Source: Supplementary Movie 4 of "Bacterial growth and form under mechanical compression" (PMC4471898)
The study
The authors squeeze living E. coli in an air-driven microfluidic device. Air pressure pushes a soft PDMS membrane down onto the cells, and micropillars on the cover glass (6 µm diameter, typically 0.8-0.9 µm high, 10 µm between pillars) set how far it can go. They study growth, shape and division, and the role of the actin homolog MreB.

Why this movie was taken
It shows cells treated with 20 µg/ml A22, a drug that partly inhibits MreB polymerization, under compression in LB medium, for comparison with untreated compressed cells. The images appear to be phase contrast, with no colour marker. Two panels are side by side, unlabelled; they are probably two separate fields. The large round objects with bright halos are most likely the micropillars and can serve as a rough scale. No clock or scale bar is seen in the frames examined. The methods give 10-12 min between images in general, not for this movie specifically. The strain is not stated for this movie (WM2724, expressing FtsZ-GFP, was used for the shape measurements).

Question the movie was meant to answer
What happens over time to the shape, size and number of A22-treated cells under compression?

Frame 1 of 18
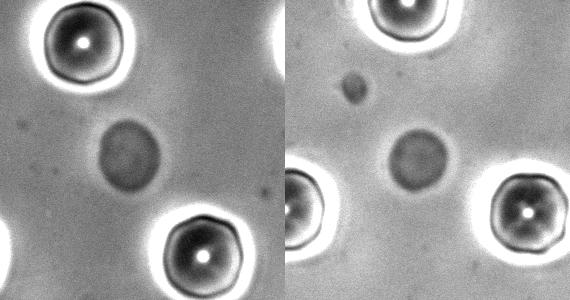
Each cell here is an *E. coli* bacterium whose turgor pressure stretches a thin peptidoglycan wall. In a normal rod, short MreB filaments under the inner membrane guide wall-synthesis enzymes to insert new material around the circumference, so the cell lengthens at roughly constant width (about 1 µm). FtsZ then assembles a ring at midcell to divide it. A22 binds MreB and hinders its polymerization, and at this dose the inhibition is partial, so wall growth should be less well oriented. The membrane pressing from above limits height to roughly the pillar height, leaving growth to spread sideways. The experiment asks what shape, size and division look like when both controls are disturbed.

The rod form is already gone; in other work, A22 alone turns *E. coli* into spheres that widen (PMC5952006). Taking the pillars as 6 µm wide, the two large cells are smooth discs or slight ovals about 4.3-5.6 µm across, with no constriction. If they are about 0.85 µm tall, they hold roughly 14-17 µm³, several times a typical uncompressed rod. Their footprints are also about twice those of untreated rods squeezed in the same kind of device, so flattening alone cannot explain their breadth; they have probably grown without completing division. Their uniform phase-dark interiors suggest intact, cytoplasm-filled cells. A neighbour only about 2-2.5 µm across, also rounded, is closer to normal volume, though one frame cannot tell whether it is growing.

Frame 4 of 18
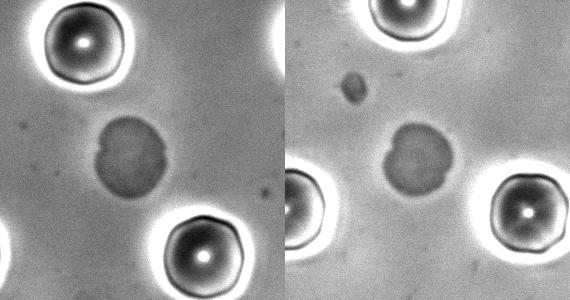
Both large cells are growing sideways and starting to divide. Their projected areas rise by about 30% and 37%, with broadening in both directions. If height stays fixed, that is real volume gain: A22 has disturbed the orientation of wall insertion, but turgor and wall synthesis still enlarge the cell. Steady growth across the interval argues against passive flattening, which in untreated cells in this kind of device happens within seconds. Both cells do become slightly less phase-dark, so some slow thinning cannot be excluded.

Each cell first indents on one side, then gains a shallower notch roughly opposite, near mid-cell. Paired notches suggest a division plane rather than random wall damage. FtsZ is probably recruiting septal wall synthesis there, in arcs that engage at different times along an unusually wide perimeter; one-sided furrows are known in other wide, rounded *E. coli*. The notches remain shallow, partly because the flanking lobes keep expanding, and neither cell has split. Untreated compressed rods also become notched, so shallow, unfinished furrows need not be an effect of A22.

The small neighbour barely changes, so it is probably dormant, damaged or dead; medium shortage alone is unlikely with a growing cell nearby.

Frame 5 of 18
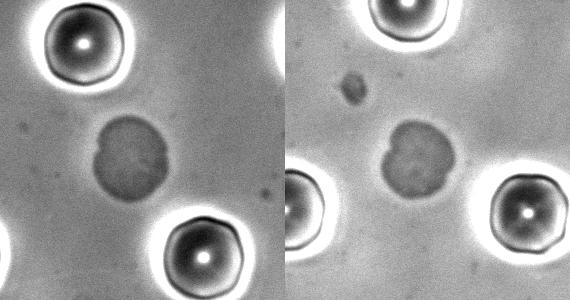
Both large cells keep enlarging while division makes little headway. Each gains roughly 11% in projected area in this single step, broadening along both axes, close to the average relative rate over the preceding steps, so growth is not yet decelerating. Untreated cells compressed in the same kind of device gain roughly 7-15% per 12 min at first. If the frames here are 10-12 min apart, partial loss of MreB function is therefore not strongly slowing growth; any effect of the load itself cannot be judged without uncompressed cells. Turgor still drives expansion, with new wall probably inserted over much of the lobes rather than along one elongation axis.

The paired notches persist at the same sites, which supports a fixed division plane over passing surface irregularity. The waist between them is no narrower, however, so the slightly clearer indentation in both cells probably comes mostly from lobes bulging around a held-back site. An FtsZ-guided arc with local septal synthesis could restrain the envelope there without yet closing inward, though FtsZ is not visible here.

The small neighbour again does not grow, consistent with dormancy or damage.

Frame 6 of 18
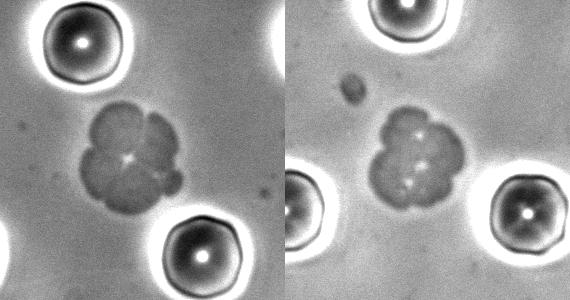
Both large cells are now dividing in more than one plane. The original paired indentations persist, and new ones have formed roughly crosswise to them, splitting each outline into about four main lobes. In the first cell, seams reach inward between lobes and meet at a phase-bright centre, probably a gap between nearly separated daughters. It also carries a much smaller bud-like lobe, suggesting unequal partitioning. The second cell has bright spots inside but less complete seams, so its lobes may still share cytoplasm; internal membrane-bound vacuoles, known in rounded MreB-deficient *E. coli*, could also explain these spots.

In other spherical *E. coli*, successive division planes often turn by about 90°, as nucleoid position and Min-protein patterns guide FtsZ without a fixed long axis. That probably applies here, although in flattened cells Min oscillations also become spatially irregular (PMC4601790).

Projected area rises roughly half in both cells, about as much as four earlier steps together, and lobes, seams and bud appear with no intermediate stage. A longer sampling gap is the simplest explanation, so this need not be faster growth. Added compression is less likely, because the small neighbour neither spreads nor pales.

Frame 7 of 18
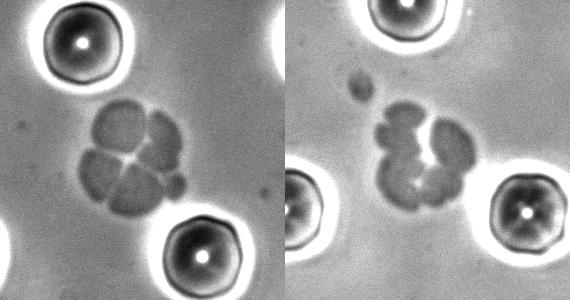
Both large cells are now turning furrows into separation. In the first, open seams divide the four main lobes almost completely, and the small bud is set off by a narrower one, so most are probably separate daughters. In *E. coli* generally, amidases split the shared septal wall, and turgor then rounds each new face and pushes sisters apart.

The second cell separates unevenly. One lobe has swung away across a wide cleft but still appears joined at its far end, leaving a horseshoe of connected lobes, while another arm is pinched into smaller, unequal lobes. The cleft runs from an earlier notch through the sites of two internal bright spots. That favours openings along developing septa over the vacuoles suggested before, though a vacuole merging with the furrow remains possible.

Cell-covered area grows only about 4-5%, roughly half the early rate. In the second field the small neighbour shifts about 0.6 µm sideways without growing, and a nearby speck and the surface texture move the same way while the pillars stay put. The membrane has probably slipped there, and that disturbance may have helped pull the cleft open. Specks around the first cell do not move, so its seams opened without any such shift.

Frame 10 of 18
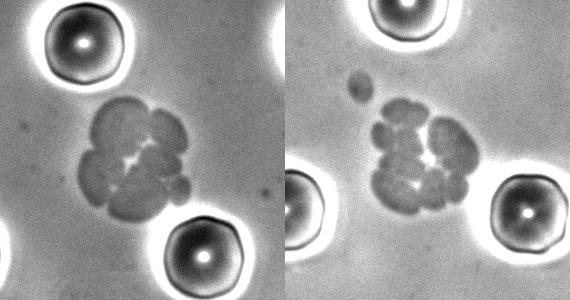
Division is now outpacing growth, so the two enlarged cells are breaking into smaller, unequal units. In the first cluster, one lobe indents, then splits into two rounded bodies, adding a new generation of furrows. In the second, the horseshoe breaks up: the end lobe and a small side lobe pinch off, and furrows cut the curved base into several pieces. Its end lobe already carries a fresh notch. FtsZ probably still assembles at several sites, but without a rod axis to fix one midcell plane, the pieces come out unequal.

Each cluster's overall extent rises only about 10-15% over three steps, well below the earlier rate, perhaps because growth has slowed or load has changed.

Some open seams in the first cluster narrow or fade, probably because growing lobes press together or overlap. Complete separation there is therefore less certain than I suggested earlier. The small neighbour still does not grow.

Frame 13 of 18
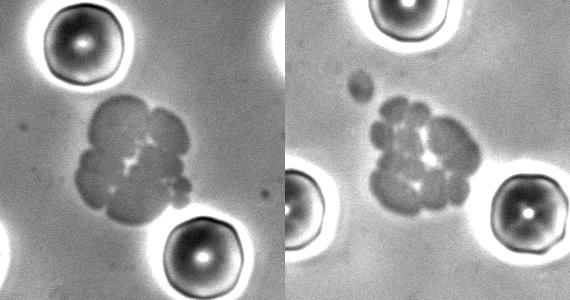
Division continues while growth has slowed sharply, so the existing biomass is being cut into smaller bodies. Each cluster's overall extent rises by only about 4-5% over three steps, well below the earlier rate. In the second cluster, the notch in the end lobe deepens steadily until two rounded bodies, probably daughters, sit side by side. Its largest lobe gains a faint seam across its width, ending near a slight angle in the outer edge, probably the start of another septum, though a fold or overlap could look similar. In the first, the small bud, about 1.6 by 2.2 µm, pinches into two unequal bodies about 1.1-1.4 µm across, and one large outer lobe gains a shallow new notch.

Because even the bud constricts, it probably inherited working division machinery and is not just a passive bleb; whether both halves contain DNA cannot be seen. Partial MreB loss and compression evidently still permit septation at very different cell sizes. Slower growth could reflect nutrient depletion, accumulated A22 damage or altered load.

The internal gaps narrow slightly as lobes press together, with little dispersal of the daughters. The small neighbour still does not grow.

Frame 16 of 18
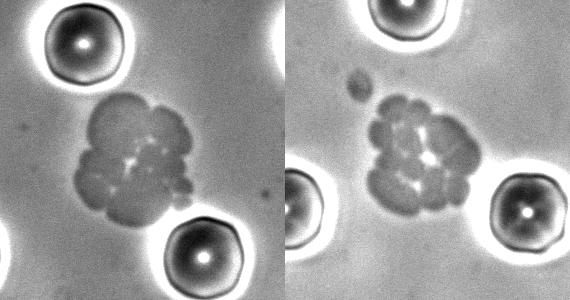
Both clusters are still partitioning themselves with little net growth: their overall extent rises by only about 4-5% over three steps, and cell-covered area by about 2-4%. In the second cluster, the seam across the largest remaining lobe persists and becomes somewhat clearer. This makes a new septum more likely than a passing fold, but the lobe has not separated. In the first cluster, small gaps more clearly set off a small body between the upper outer lobe and the divided bud, and that outer lobe itself begins to indent along its free edge.

The two halves of the bud remain side by side, but the outer half has paled while its partner stays phase-dark. It may have thinned or lost contents, although the nearby pillar's halo also brightens that spot.

Septation apparently needs little added volume here, perhaps because these oversized cells already hold enough material for several divisions. The large lobes still persist beside tiny ones, so size remains poorly equalized. Daughters stay packed together, probably held by compression, adhesion or incomplete wall splitting. The small neighbour still does not grow.

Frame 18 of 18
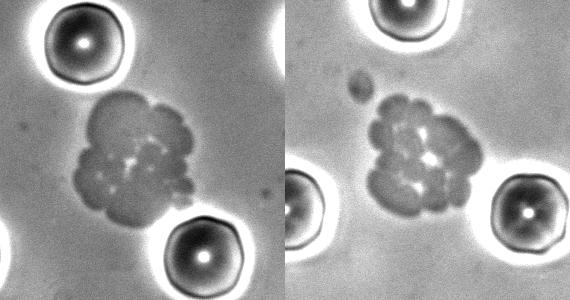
Both clusters expand by only about 3% in outline, yet partitioning goes on. In the first cluster, the upper outer lobe's fresh indentation becomes a distinct notch that marks off two rounded bulges. The large lobe on the opposite side, notched earlier, now shows two small bright gaps inside it, probably openings along developing septa. Small gaps also more clearly outline a rounded central body. In the second, the seam between the small outer lobe and its neighbour looks more open. Wall hydrolysis and turgor-driven rounding probably continue to separate sisters, although a slight focus change could also sharpen these gaps.

The faint seam across the second cluster's largest lobe is still present but does not open, so a septum there is likely but unfinished. No new body is completely freed, and the unchanged neighbour still shows no growth.

By the end, each rounded founder has become a packed group of roughly ten very unequal bodies. Growth and division therefore survived partial MreB inhibition under compression, but rod shape and even partitioning did not recover. Without matched controls for each treatment here, the effects of drug and load cannot be separated.

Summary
In a normal *E. coli* rod, MreB orients wall insertion and FtsZ builds one midcell septum. Here A22 partly disables MreB and the membrane limits cell height, so growth spreads sideways. Frame 1 shows two smooth discs about 4.3-5.6 µm wide. By frames 4-5 they have broadened, by about 10% in area per frame, and carry paired notches, probably an early division plane. At frame 6 crosswise furrows appear and projected area jumps by about half. At frame 7 the first cell is four main lobes plus a small bud, while the second is an unevenly cut horseshoe. Through frame 13, division outpaces growth: lobes, and even the bud, pinch into smaller bodies. From then to frame 18 the clusters grow by only about 1-2% per frame, while new notches and seams still form and gaps between bodies mature. Turgor and wall synthesis thus enlarge the cells, and septation, presumably FtsZ-driven, then partitions them. No clock is shown; at 10-12 min per frame the movie would span about 3 h, but the jump at frame 6 probably hides a longer gap.

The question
The movie answers this partly. Shape goes from smooth disc (frame 1) to notched (frames 4-5), to multi-lobed (frames 6-7), to a packed cluster of rounded bodies (frames 10-18); no rod forms. Each cluster's footprint, gaps included, ends about 3.5 times its founder's area, and cell-covered area about 3 times, with most of the gain before frame 7. Individual bodies become smaller and very unequal. Number rises from one cell to roughly ten bodies per founder, although some seams may be incomplete septa or overlaps. One small neighbour never grows. Untreated compressed rods in a separate movie of this study widen and become notched at a broadly similar early rate, if frames here are 10-12 min apart, but stay elongated and do not visibly separate in about 90 min. With two growing cells, no A22-treated cells without load and no height or FtsZ signal here, the movie cannot separate drug from load, or prove that every body is a separate, viable cell.

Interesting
1. Furrows form crosswise before the first plane finishes (frames 5-7), and the pieces are very unequal. A wide cell with several nucleoids may support several FtsZ arcs at once. Untreated *E. coli* squeezed into shallow channels reach similar widths and have irregular Min oscillations, yet divide into nearly equal volumes (PMC4601790), so flattening alone may not explain the inequality. I am fairly confident of the geometry but not the cause. Imaging FtsZ-GFP with a DNA stain, and repeating in *min* or *slmA* mutants, would test it.

2. Division continues after expansion slows sharply, and a bud only about 1.6 by 2.2 µm still constricts (frames 10-13). One of its halves then pales beside its dark partner, perhaps losing contents, though a pillar's halo is close. Septation may be spending a backlog of stored volume and chromosomes, with weak size control; some tiny bodies may lack DNA. Confidence is moderate. DNA and membrane dyes, followed by regrowth after washout, would test it.

3. Both fields jump in area at frame 6 by about four steps' worth of earlier growth, while the non-growing neighbour neither spreads nor pales; a missing time gap explains this better than added load. Between frames 6 and 7 the neighbour, a speck and the surface texture in the second field shift about 0.3-0.6 µm sideways past fixed pillars, just as that cell's cleft opens wide. The membrane probably slipped there, and may have pulled half-cut lobes apart. The first field shows no such shift, yet its seams open too, so slippage is not required. Confidence is moderate for the slip and low for its effect. Logging pressure and time stamps, marking the membrane with beads, and stepping the pressure during constriction would test it.

